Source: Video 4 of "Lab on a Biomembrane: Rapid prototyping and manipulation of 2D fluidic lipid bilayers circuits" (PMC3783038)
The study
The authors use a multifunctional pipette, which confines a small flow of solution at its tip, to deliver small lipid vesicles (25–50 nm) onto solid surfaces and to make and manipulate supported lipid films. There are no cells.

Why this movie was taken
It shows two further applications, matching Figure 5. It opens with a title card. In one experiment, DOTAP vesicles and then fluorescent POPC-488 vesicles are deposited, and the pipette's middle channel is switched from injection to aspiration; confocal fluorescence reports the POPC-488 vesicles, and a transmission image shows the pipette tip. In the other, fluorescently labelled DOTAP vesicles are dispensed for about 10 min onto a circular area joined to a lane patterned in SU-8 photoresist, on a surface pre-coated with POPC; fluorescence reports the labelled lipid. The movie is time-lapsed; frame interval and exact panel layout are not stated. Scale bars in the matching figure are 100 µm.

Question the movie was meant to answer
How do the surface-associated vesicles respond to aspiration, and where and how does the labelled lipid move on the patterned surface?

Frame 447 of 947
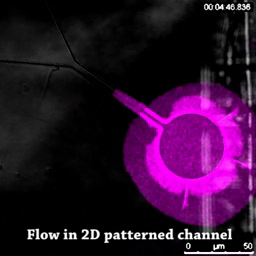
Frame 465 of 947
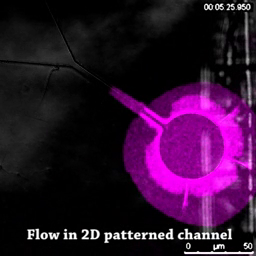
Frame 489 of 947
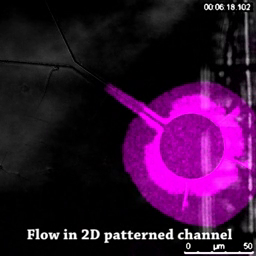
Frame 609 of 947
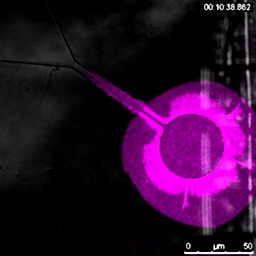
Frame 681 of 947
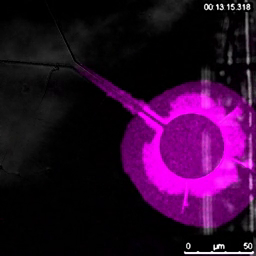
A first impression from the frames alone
The lane's centre line is dim near the pad but filled farther downstream. Seen: from about 1:25 the first stretch of lane shows two bright rails around a dark core. Farther out, roughly where the lane leaves the delivery zone, the strip is labelled across its whole width, and this lasts for many minutes. The floor nearer the source is therefore dimmer than the floor farther away. Established: label diffusing or spreading along one uniform floor from a source should fall steadily with distance. Inference: much of the DOTAP may travel along the walls or the adjoining resist and spread onto the floor only downstream, so the working conduit is the border and not the channel floor. A lane that is deeper or wider near the pad, or changed focus, could give the same pattern, because the transmission outline shows two clear walls only close to the pad.

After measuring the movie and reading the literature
Lane floor is not dimmer near the pad
In one movie of one lane, a thin lipid strip seems hollow near its source and filled farther out, but its middle as displayed fades with distance and only the very bright borders near the source stop.

What cannot be tested comes first: there is no z-stack, no bleaching of a rail and no unsaturated raw data, and only one patterned lane exists. None of the three other movies shows one in the frames sampled. The conclusion covers the displayed brightness of this lane.

The reader saw a lane whose middle is dark near the source and filled farther out, and inferred that lipid runs along the borders and reaches the floor downstream. The rails and the plainer strip are real. The claimed order of floor brightness is not found.

Near the pad, two rails close to saturation flank a core about 3 px wide. They stop about 22 px from the mouth, at the edge of the vesicle stream. The core does not brighten there: at frames 429-439 it reads 158, 153, 137, 133 and 119 with increasing distance. From frame 381 the far core exceeds the near core in 0 of 273 decoded frames (mean ratio 0.81), while the rails fall to 0.55. The core looks dark because its neighbours are very bright.

Several measurements count against this. Rail light may blur into the narrow core. Correcting for it with the pad edge keeps the order in averaged windows, but that estimate is noisy. At its upper end, 34 of 273 single frames reverse; at a stronger blur than measured, 93 do. A box fit with more blur also put some near cores lower. Inside the rail zone the core is higher at s=14-20 than at the mouth in 130 of 287 frames, and just past the delivery edge in 16, but at 34-42 px in none.

The strip does not stay filled: core/edge falls from 1.26 to 0.61 at 34-42 px.

I think vesicles delivered from above load extra label on the 2 um SU-8 walls within the stream, while outside it only spread film is present. This cause is inferred, not tested. Front distance squared is linear in time (r = 0.999), which fits spreading but does not identify the surface. A border path keeps a small chance: early rails precede the core, though that region is fed directly, and the front test outside it is weak.

Fig. 5g of the source paper already plots a falling in-lane intensity with a step near 14 um, and Fig. 5h-j shows the rails. The supplement sections read add no lane data. The nearest other paper opened, PMC4882513, shows label brightness following the surface, with the opposite sign. I score this low.

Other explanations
1. Border conduit supplying the downstream floor (about 10 %). For: in frames 325-337 rails in the zone are brighter than the core (frame 327, s=4-6: 145 against 59); late strip edges exceed the core; with strong blur (b=0.08) the far core would exceed the near one in 93 of 273 frames. Against: those early rails lie in the delivery disc and can be loaded directly; outside it the centre leads or matches the rail rows (frame 441: 55.5 px centre, 47.5 at u=-5, 54 at u=+2), a weak test because blur alone gives a convex front.
2. Focus or depth (about 10 %). For: 2 um walls, no z-stack; defocus of the floor near the pad is not excluded. Against: the core level changes smoothly, and the step coincides with the delivery edge.
3. Lane narrowing below resolution (about 5 %). Against: a trough is resolved beyond the delivery edge in later frames (719-757).
Video chroma blur is not a separate cause: it is part of the blur tested in a check.

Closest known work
PMC3783038 (opened): same experiment; Fig. 5g plots the fall with distance and Fig. 5h-j shows the rails. It does not compare rails, core and strip; that comparison is all that is left, and it is minor.
PMC4882513 (opened, passages): glass patterned with hydrophobic PDMS or OTS, where label brightness follows the surface. Differs: 3 nm PDMS patterns, no spreading lane, and the glass side is brighter, the opposite of here.
PMC10232046 (not opened, search abstract only): precursor ionic liquid creeping ahead in a silicon corner; only an analogue of the border-conduit idea.
No closer open paper in nine searches.

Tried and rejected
Blurred box model of transverse profiles: depends on assumed blur and on saturation, and at 1.4 px some near cores fell below downstream ones, against my reading. Pad-edge blur response: used, but noisy and sometimes negative, so a sensitivity scan was added. Row-wise front position: rails do not lead outside the zone, but the test is weak. No near-duplicate decoded frames.

